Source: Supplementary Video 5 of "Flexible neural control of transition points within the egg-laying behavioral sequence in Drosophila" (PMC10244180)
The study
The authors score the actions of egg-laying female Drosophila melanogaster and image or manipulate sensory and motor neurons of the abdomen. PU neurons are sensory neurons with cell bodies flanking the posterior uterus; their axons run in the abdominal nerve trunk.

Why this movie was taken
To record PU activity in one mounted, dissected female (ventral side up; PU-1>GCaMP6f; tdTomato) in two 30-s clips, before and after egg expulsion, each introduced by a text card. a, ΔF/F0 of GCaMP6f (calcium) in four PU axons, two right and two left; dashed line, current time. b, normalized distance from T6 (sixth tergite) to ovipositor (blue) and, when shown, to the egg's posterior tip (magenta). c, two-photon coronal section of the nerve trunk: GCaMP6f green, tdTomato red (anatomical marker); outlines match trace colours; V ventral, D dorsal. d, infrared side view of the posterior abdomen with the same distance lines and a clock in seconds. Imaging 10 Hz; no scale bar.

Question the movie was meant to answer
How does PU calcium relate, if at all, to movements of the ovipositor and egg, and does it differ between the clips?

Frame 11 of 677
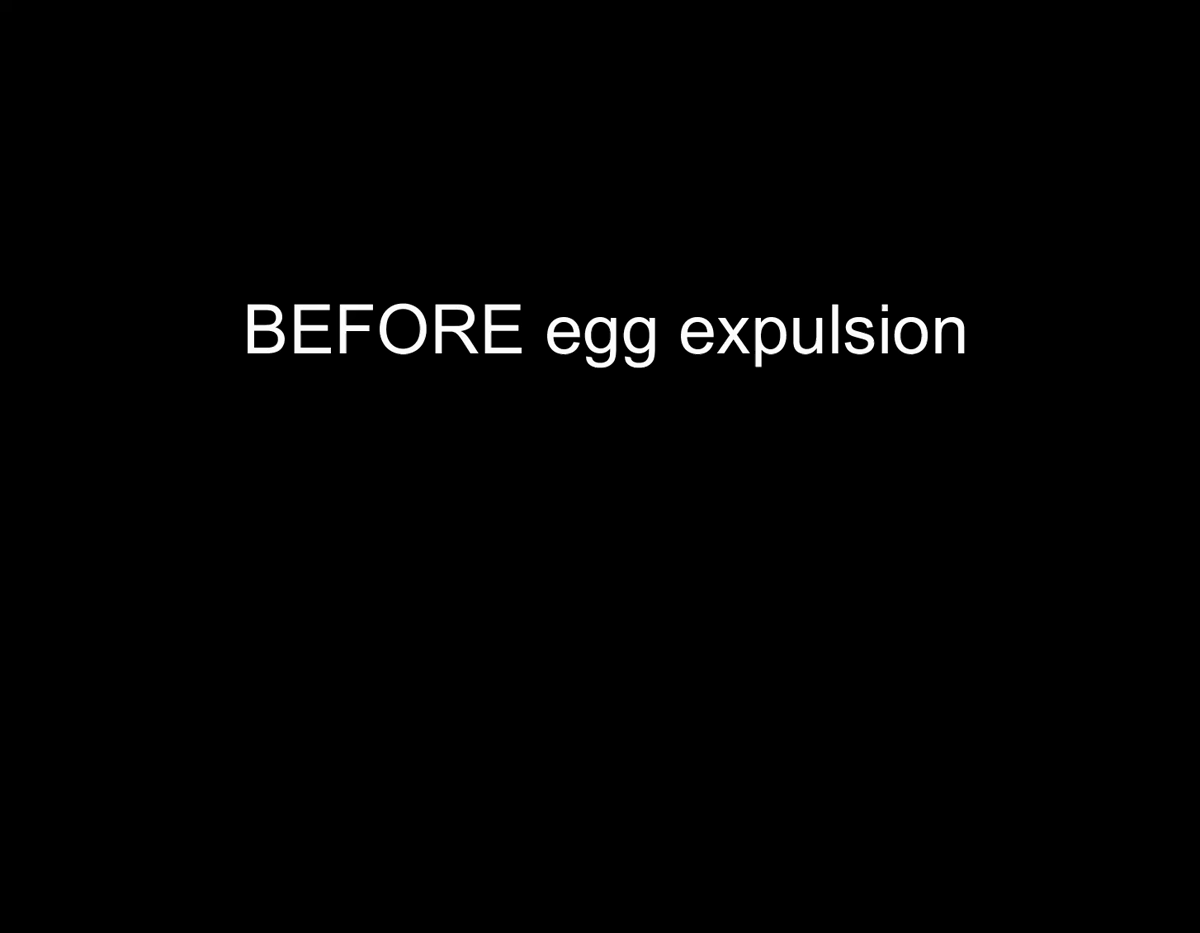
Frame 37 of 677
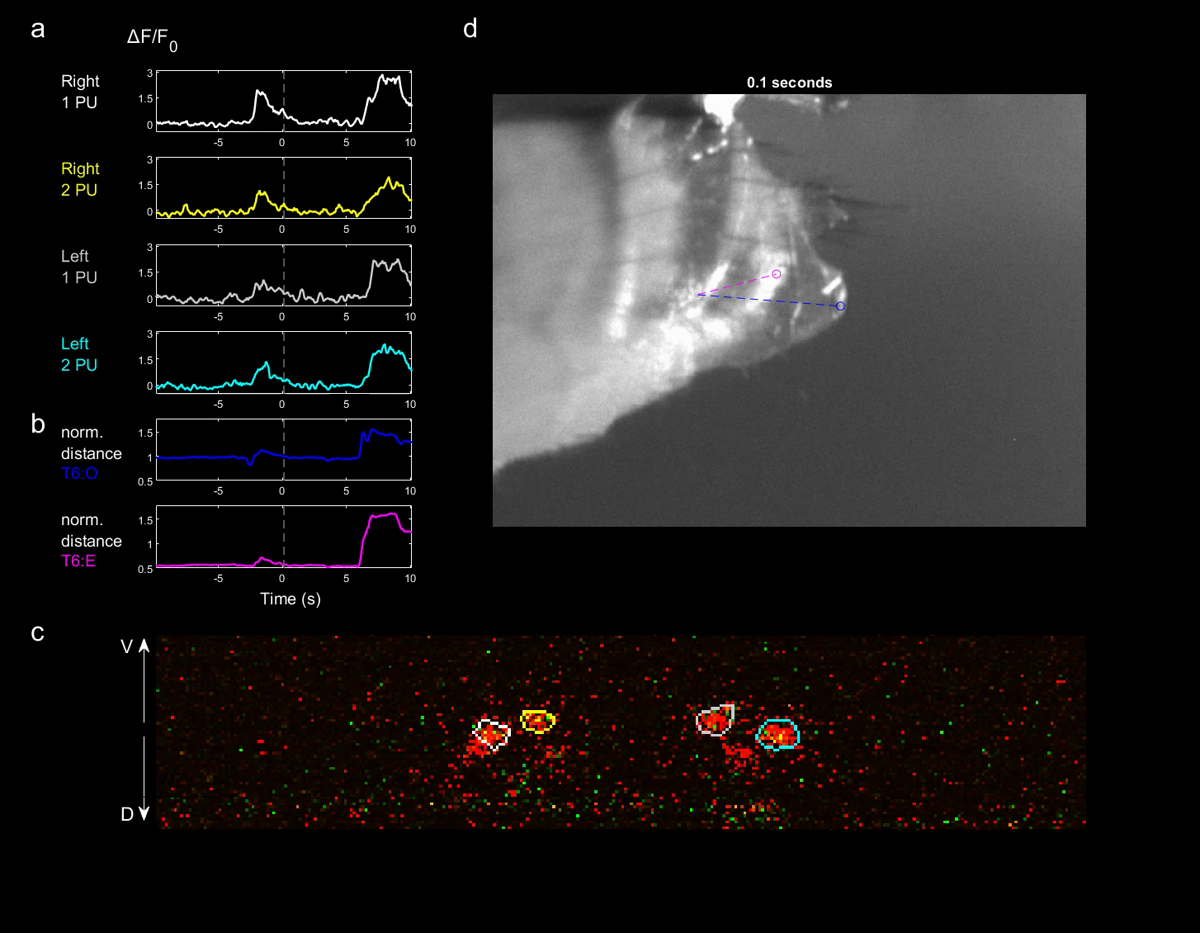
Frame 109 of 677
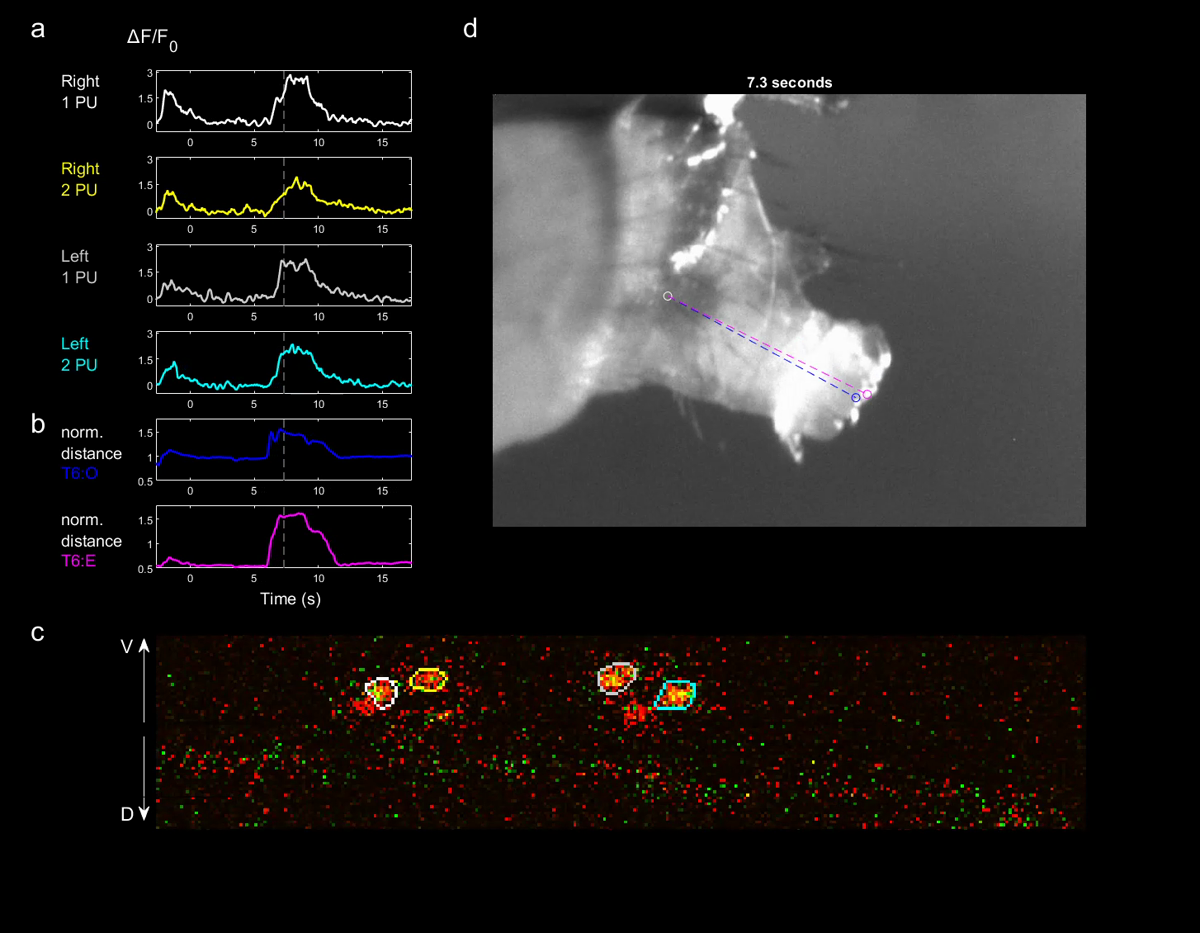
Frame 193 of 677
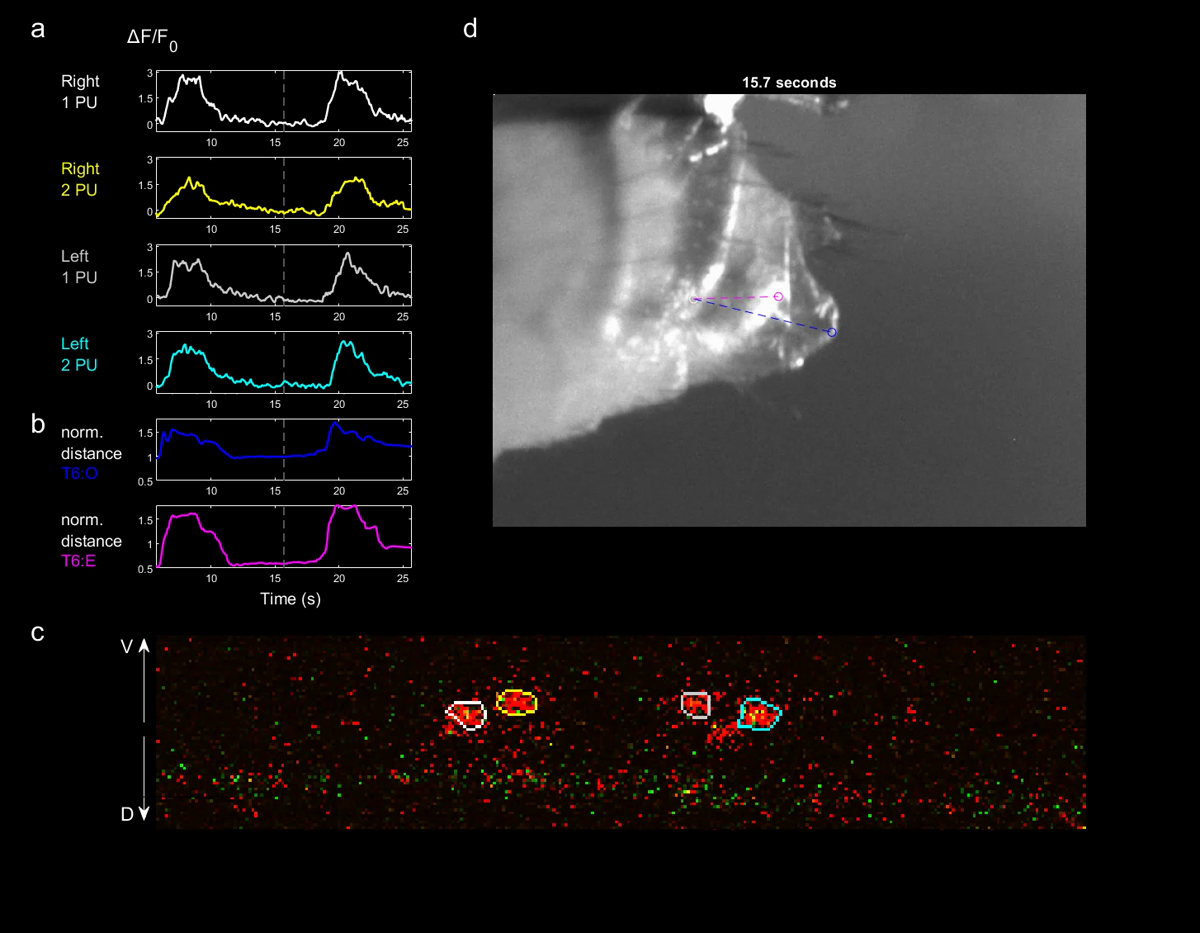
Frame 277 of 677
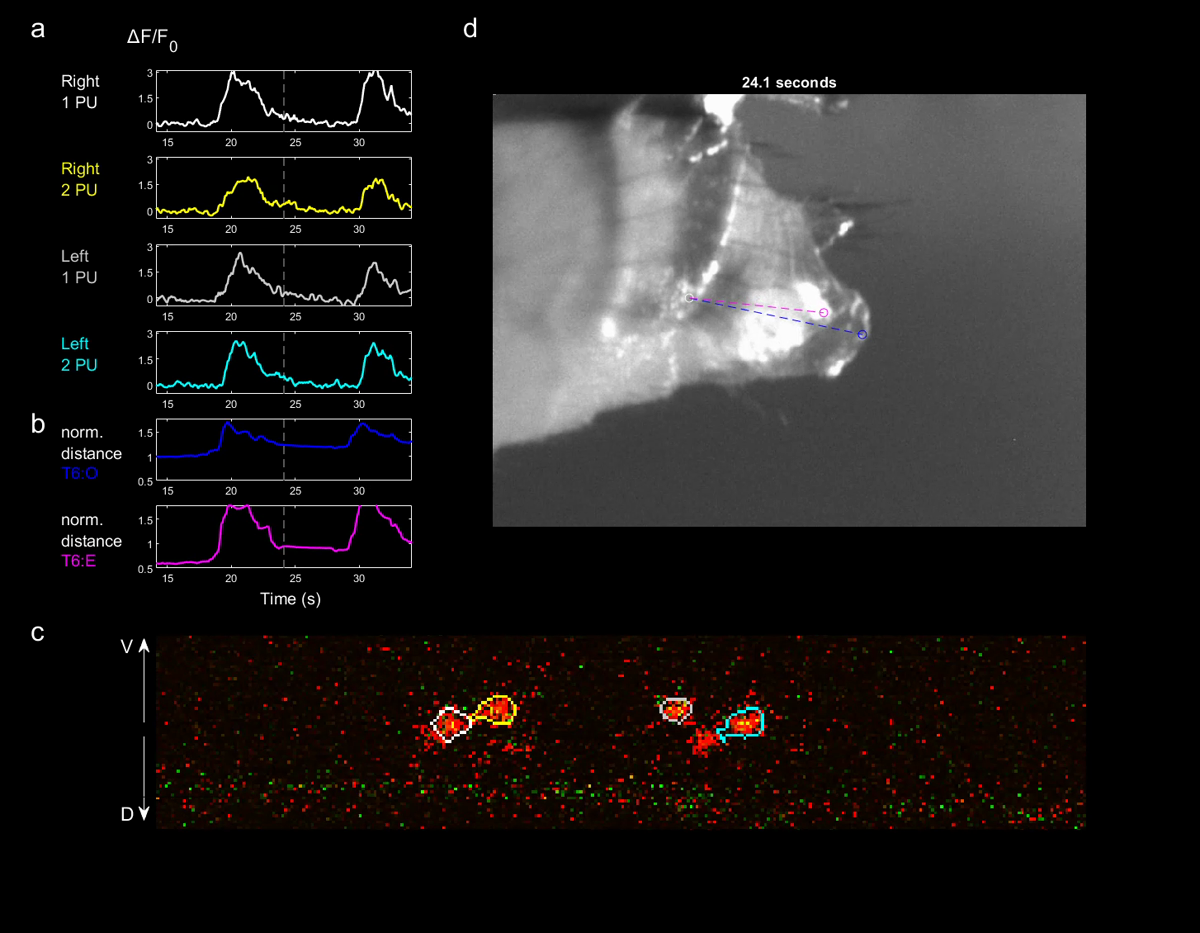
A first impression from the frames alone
PU calcium seems to depend on speed or pressure and not on egg displacement alone. The traces show that a quick small egg shift near -2 s (about 0.55 to 0.7) accompanies a Right 1 rise near 2, whereas a slow creep before the second push (about 0.6 to nearly 0.8) leaves all axons near baseline. Resting at about 0.9 is also silent. In the second push Right 1 and Left 1 begin to fall while the egg is still well out. Inference: phasic sensing, a pressure threshold or adaptation would each produce this. Established knowledge: many mechanosensory neurons respond preferentially to changing stretch. Indicator kinetics do not explain silence during a creep of more than a second.

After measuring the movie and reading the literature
Egg-sensing neurons track more than egg position
In two recordings, five of eight uterine sensory axons were active at an egg position where, or short of where, the same axon was silent at another time, but these films cannot say whether egg speed, adaptation or wall strain is the reason.

PU neurons on the posterior uterus were reported to signal the egg's entry into the ovipositor. The first reader proposed that they follow speed or pressure, not displacement alone. The experiments that would decide this, imposed ramps and holds with pressure recording, are not in the paper's movies, so I tested what two films allow: eight axons, four in each.

Displacement alone is not enough in five of eight axons. In Video 5 all four respond (0.9-1.9) to a small event near -2 s, when the tip moves only from 0.55 to 0.71, yet all four are silent for seconds with the egg resting at 0.86-0.92. That event lies before the clip, happened once and has no images. In Video 4 one axon, Right 2, is active at 0.87 and silent at 0.88 on independently tracked distance; the other three show no such conflict.

Speed is neither established nor excluded. The creep before push 2 is silent, as reported, but its fast final part falls within the ordinary 0.4-1.2 s delay between egg movement and calcium, so it proves little. With a free delay, a speed model fits Video 5 about as well as a position threshold and better in two axons. It fits clearly worse in three Video 4 axons and needs long delays and decays; at -2 s calcium comes 0.3-0.5 s before that speed is reached. Near-still holds stay bright in four of four Video 5 axons in push 1 and in three of four Video 4 axons; Left 1 fades from 1.7 to 0.56. Sustained signalling with adaptation in some axons is the simplest summary, at about even odds. An adapting-position model does well in Video 5 but loses to fixed position in Video 4.

The cause is untested. Calcium leading the tip by 0.2-0.3 s in the early event hints at strain or contraction; ovipositor retraction alone does not reproduce it. CMU motor calcium was imaged in other recordings only. Red signal in the axons drops 10-15% in pushes, unexplained.

The paper plots most of this: Fig. 5g marks Right 2's small events without comment, Fig. 5j appears to omit the -2 s event, and Supplementary Fig. 4 shows calcium decaying while mean egg distance stays raised. I found no discussion of rate or adaptation in its text. Mixed dynamic and sustained stretch signalling is known in larval dbd neurons, and sustained limit sensing in a leg hair plate. This is a modest new case of a familiar property, resting on few events.

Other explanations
Pure speed sensing, about 15%. For: free-delay fits of 0.81-0.89 in Video 5, better than fixed position in 2 of 8 axons and tied in 1. Against: these need a 0.5-0.8 s delay (0.8 was the limit tried, reached in 6 of 8) and 1.8-6 s decay; at -2 s calcium leads; V4 R1 and L2 fit clearly worse and hold for 3 s; V4 R2 rises at speed 0.02.

Fixed tip-position threshold per axon, about 20%. For: fits 0.80-0.96 in 7 of 8 axons; explains both creeps and, with a threshold above 0.92, the silent rest. Against: the -2 s event in 4 of 4 axons, V4 R2. If that unseen event is mistracked, only R2's small contrast (E differs by about 0.01) remains.

Wall strain, pressure or contraction as input, about 35% (can underlie the best reading). For: calcium reaches 20% of peak 0.2-0.3 s before E at -2 s, but 0.1-0.9 s after it in later Video 5 pushes. Against: small lead, three-point smoothing, no pressure or muscle signal.

Ovipositor extension: fits Video 4 as well or better (0.72-0.95), and V4 R2 is active at O 1.05 and silent at 0.99; but empty extrusions to O 1.45 give little, about 0.6 at most. Unlikely alone, about 5%. Retraction alone also fails.

Two-dimensional distance is a poor proxy, about 25%, not exclusive. Motion artefact, about 5%; axon red drop unresolved.

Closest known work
Nearest opened: PMC10244180 (source): same traces and the egg-entry account. Left as new: axon-by-axon evidence that tip position alone is insufficient in 5 of 8 axons, and the limits of a speed account.

PMC4506125 (passages opened): larval dbd stretch receptors depolarise strongly during stretch, then settle to a lower hold. Same kind of mixed dynamic and static signal; differs in imposed body-wall stretch and voltage recording.

PMC13009157 (passages opened): leg hair plate, sustained signal near a movement limit, no phasic tuning found; differs in organ and external hairs.

Abstract openings only: PMC6624193, PMC7752136, PMC7920550, PMC3396843, PMC10713638. None of these openings describes egg-position or rate tuning in the uterus.

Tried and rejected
My first claim that speed fits worst in 8 of 8 axons: it held only without a delay and is withdrawn. My claim that silence above the -2 s speed excludes speed: confounded by the usual 0.4-1.2 s delay. Ovipositor retraction as trigger of the -2 s event: near silent elsewhere. Hidden egg retreat in push 2 from axis clipping: panel d shows about 1.7 until 21.3 s. Left-out-event fits: exploded when unbounded; bounded, adapting position leads in Video 5 (0.80-0.87) but is poor in Video 4 (0.05-0.13), and fixed position is also poor there (-0.55 to 0.44). Crude box measure of red (r=-0.83 with calcium), replaced by axon pixels, which still drop 10-15%. Searches found no direct match.

